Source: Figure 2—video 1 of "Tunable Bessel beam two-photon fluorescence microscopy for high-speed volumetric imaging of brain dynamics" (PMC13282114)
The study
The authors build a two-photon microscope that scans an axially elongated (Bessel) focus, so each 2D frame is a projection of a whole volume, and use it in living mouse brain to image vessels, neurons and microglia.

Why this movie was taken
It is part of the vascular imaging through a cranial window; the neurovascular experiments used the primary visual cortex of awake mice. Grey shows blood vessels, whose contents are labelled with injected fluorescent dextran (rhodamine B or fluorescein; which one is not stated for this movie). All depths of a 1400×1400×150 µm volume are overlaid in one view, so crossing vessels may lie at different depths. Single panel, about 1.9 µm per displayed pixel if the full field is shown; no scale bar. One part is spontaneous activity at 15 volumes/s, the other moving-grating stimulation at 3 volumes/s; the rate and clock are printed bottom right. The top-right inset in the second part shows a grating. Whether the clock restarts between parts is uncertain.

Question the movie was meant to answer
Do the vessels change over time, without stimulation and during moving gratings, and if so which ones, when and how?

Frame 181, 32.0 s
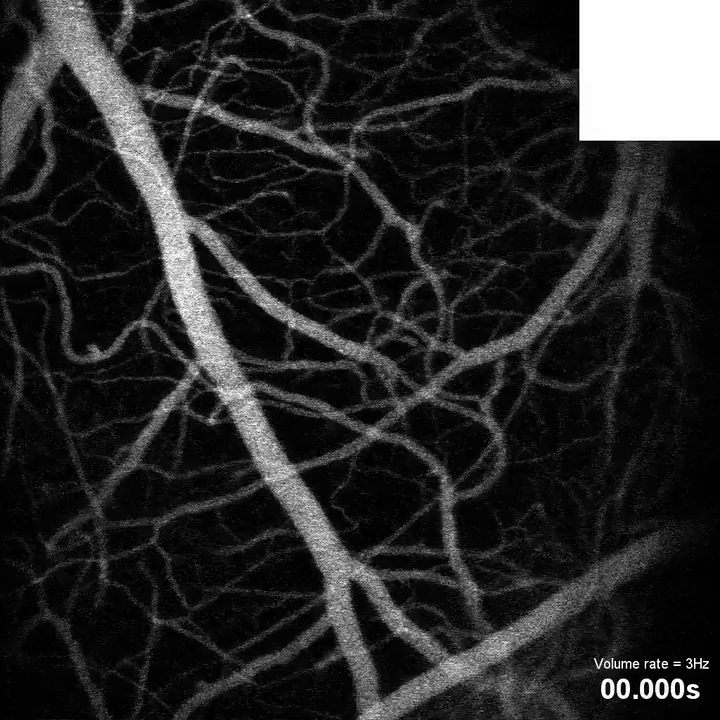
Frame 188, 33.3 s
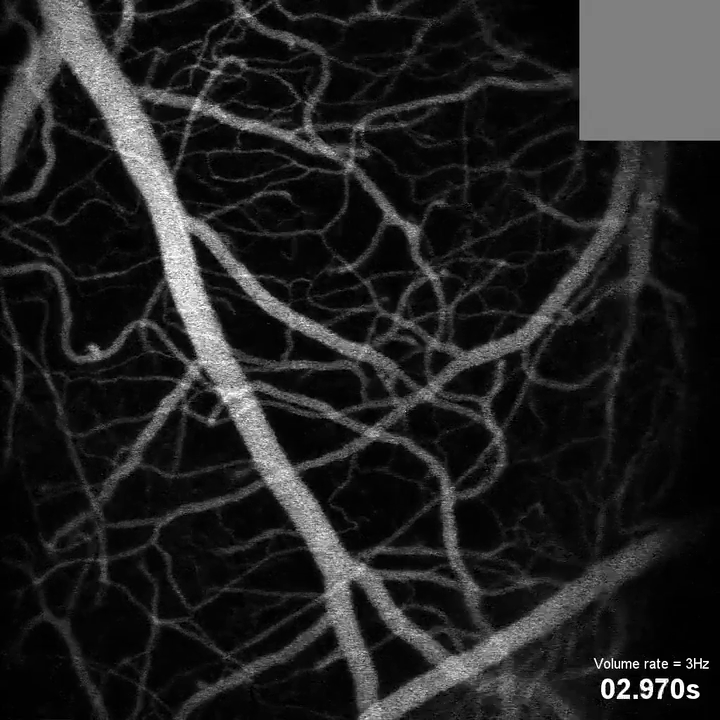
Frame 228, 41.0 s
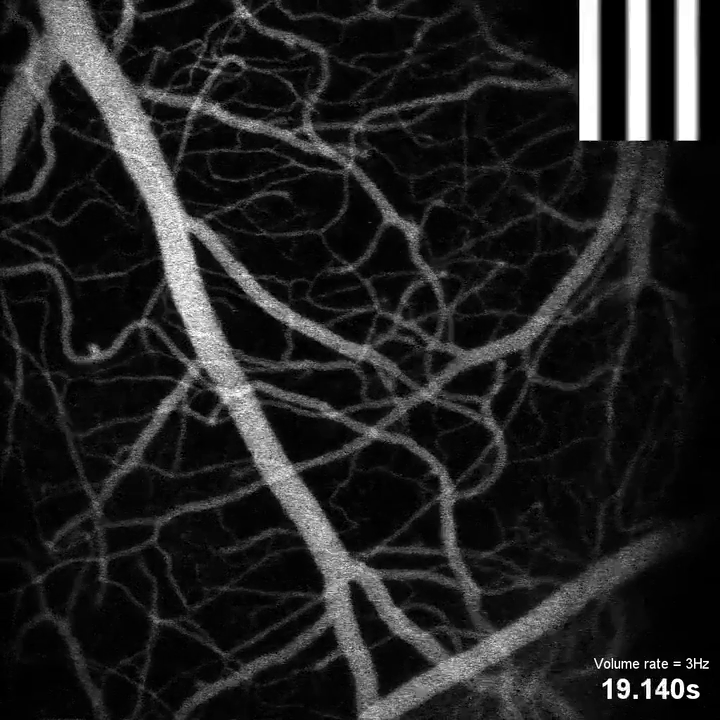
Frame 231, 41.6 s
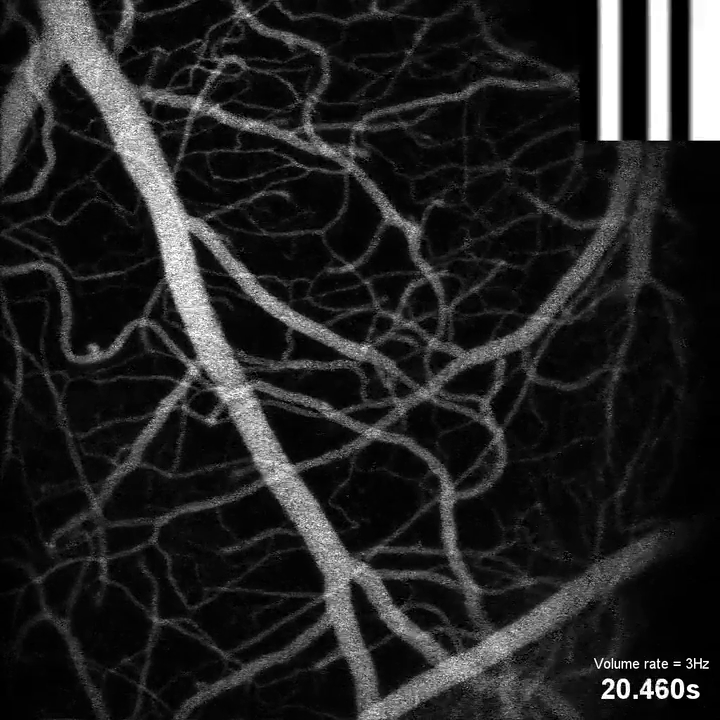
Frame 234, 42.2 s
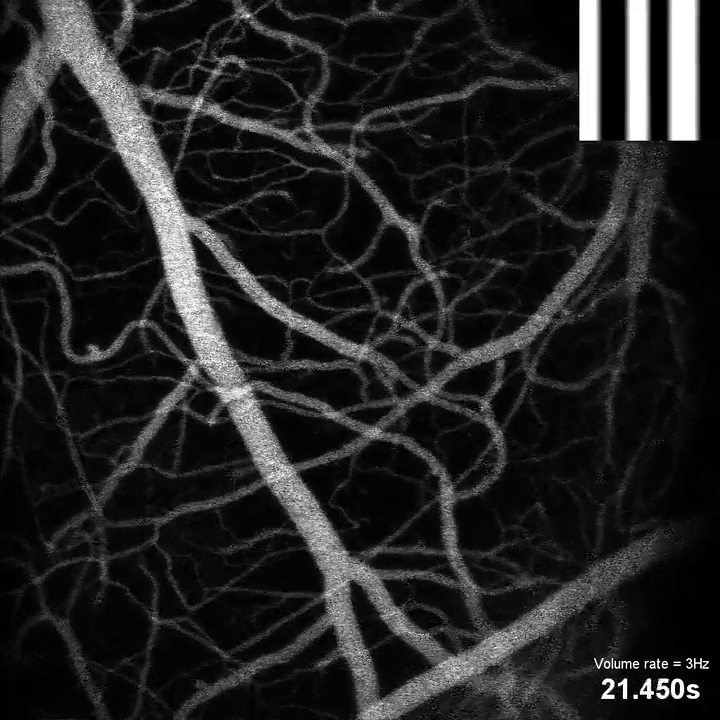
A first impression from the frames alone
The gratings favour the S-bend arteriole, while resting dilations act on both more evenly. The noted widths give relative gains for the S-bend versus the forked arteriole of about 17% vs 6% (first horizontal grating), 16% vs 10% (first oblique) and 13% vs 6% (second horizontal). The weak first vertical and last oblique responses show a similar ratio of about two. At rest the pairs are closer: about 14% vs 11%, 20% vs 14% and 25% vs 18% for the three strong dilations, and almost equal during the first constriction (about 22% vs 21%). Possibly the resting events are driven by a broad signal such as arousal, while the gratings drive neurons nearer the S-bend tree and the dilation weakens as it spreads to the forked one. The second vertical grating, which added to an already dilated S-bend, gave nearly equal gains (about 7% vs 6%). The differences are about 1 µm, below one displayed pixel, so fits averaged along each vessel are needed.

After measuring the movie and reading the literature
Gratings do not clearly favour one arteriole
In one mouse, a winding brain arteriole changed its width proportionally more than a nearby forked one both at rest and during moving stripes, and there is no reliable sign that the stripes strengthen this difference, although a small effect could have been missed.

In this single awake mouse, arterioles widen and narrow together, both at rest and when moving gratings appear. The first reader thought gratings favour a winding "S-bend" arteriole about two to one over a forked one, while resting events act more evenly. I traced both vessels, a third arteriole and several veins, and measured width averaged along each in every frame. Neural activity, retinotopy and behaviour cannot be tested here.

The width changes are real. Arterioles vary by several percent while large veins stay within about 2%. The S-bend changes more than the fork in 7 of 7 resting events and 7 of 8 gratings. Resting gains match the first reader's; evoked ones were exaggerated (first horizontal grating about 9% versus 5%, not 17% versus 6%).

A change of ratio between states is not established. Some measures lean toward it: event slopes are 1.28 at rest and 1.60 under gratings, one of four estimators and one segment pair give p below 0.01, and 6 of 8 gratings lie above the resting slope. Others do not: the interval on the quotient includes one, the upstream fork segment and the central arteriole are flat, and whole-trace slopes are 1.35 and 1.28. In 8-second pieces the quotient is 1.07 (p 0.67), and with dilations only the median over 60 scoring choices is 1.07. The snippet test is not blind: it detects an injected extra preference of 1.35 times, though not 1.2 times. So a doubling is excluded in this recording, and a small preference is not.

The simplest reading is a fixed difference between vessels sharing one signal. In absolute pixels the slopes shrink to 1.08 and 1.18, so most of the difference is that the S-bend is narrower. The cause is untested.

Two cautions for users of the movie. The two largest of five resting dilations coincide with image motion, so movement or arousal is plausible, but unseen. And the grating section is probably joined from separate trials: at 4 of 7 grating-off cuts the S-bend drops 7-13%, beyond any step elsewhere, and Methods record only 8 s of each 16-s trial. Instant recovery at grating offset should not be read as physiology.

The paper reports arteriolar dilation with little venular change in another field, not gain ratios. Slightly wider responses to locomotion than to sensory stimulation and brain-wide visual vasomotion are already published. No other movie opened permits a test.

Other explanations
1. Gratings truly favour the S-bend tree. For: event slopes lean that way; early rise two frames after onset is larger in L than Ufork in 6 of 8 trials by FWHM, though only 5 of 8 by the fixed threshold. Against: whole-trace and snippet tests, U1 and C; cross-correlation lags are only -0.3 to 0.4 frame and inconsistent in sign for Ufork between estimators, so no lead of L over the fork is shown. A modest effect (x1.2) is below detection. About 12% for a meaningful preference.
2. Movement or arousal drives the large resting dilations. For: 2 of the 5 rest dilations, the two largest, coincide with image motion (2.1 and 1.5 px/frame vs 0.11 in quiet rest and 0.11 with gratings); a third shows weak motion (0.40). The two smaller ones were not tested for motion. Behaviour is not shown; movement is inferred. About 70% for the large events, and independent of the ratio claim.
3. Motion blur changes the resting ratio. Vein width rises 1.1-1.3% in those events against 12-24% in arterioles. About 5%.
4. Splicing shapes evoked baselines. Two-frame steps at the 7 grating-off cuts exceed every other step (minimum -6.4% L, -4.7% C) in 4 of 7 for L (-6.6, -13.2, -10.3, -7.2) and 3 of 7 for C (-14.0, -6.2, -5.5); the other cuts show no such step. Methods record 4 s grey plus 4 s grating of each 16-s trial. The evoked clock is very likely (about 85%) eight joined pieces. This adds baseline error but does not create within-trial dilation.

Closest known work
Nearest: PMC9010417 (opened, passages): awake mouse whisker cortex; locomotion alone gives a slightly wider blood-volume response than whisker stimulation and the two add roughly linearly. Same idea of broad rest versus local evoked; differs in cortex, in measuring haemoglobin rather than diameter, and in recording running.
PMC13282114 (source, opened, passages): arterioles dilate to gratings, venules barely; no rest/evoked gain ratio.
PMC11023696 (opened, passages): visually driven vasomotion in awake mice spreads over the whole cortex, so a visual drive need not be local.
PMC9048976 (opened, passages): grating-evoked dilation of single arteries in cat V1, veins cited as non-dilating; no resting comparison seen.
PMC7481125 (opened, passages): stimulus-induced dilation travels back to pial arteries in awake mice; no ratio seen.
PMC7556878, PMC8270975, PMC11931294: abstracts in search results only.
Left as new: nothing established. A per-vessel evoked versus resting gain comparison was not found in what I read, but here it gives no reliable difference.

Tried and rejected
First PCA captured drift and the grating inset; repeated masked and detrended. One venous centreline jumped between vessels (V2), dropped. Gaussian-fit widths of large veins were unstable, not used as control. Earlier thought that L leads the fork under gratings, from the trial average (3.4% vs 1.3% two frames after onset): not upheld by lag analysis. Pixel noise did not tell whether the evoked clip is a trial average; gratings step in order by 45 degrees where Methods say randomised, so sorting is likely but averaging undecided. Saturation: none in boxes around L and U in the one frame tested.

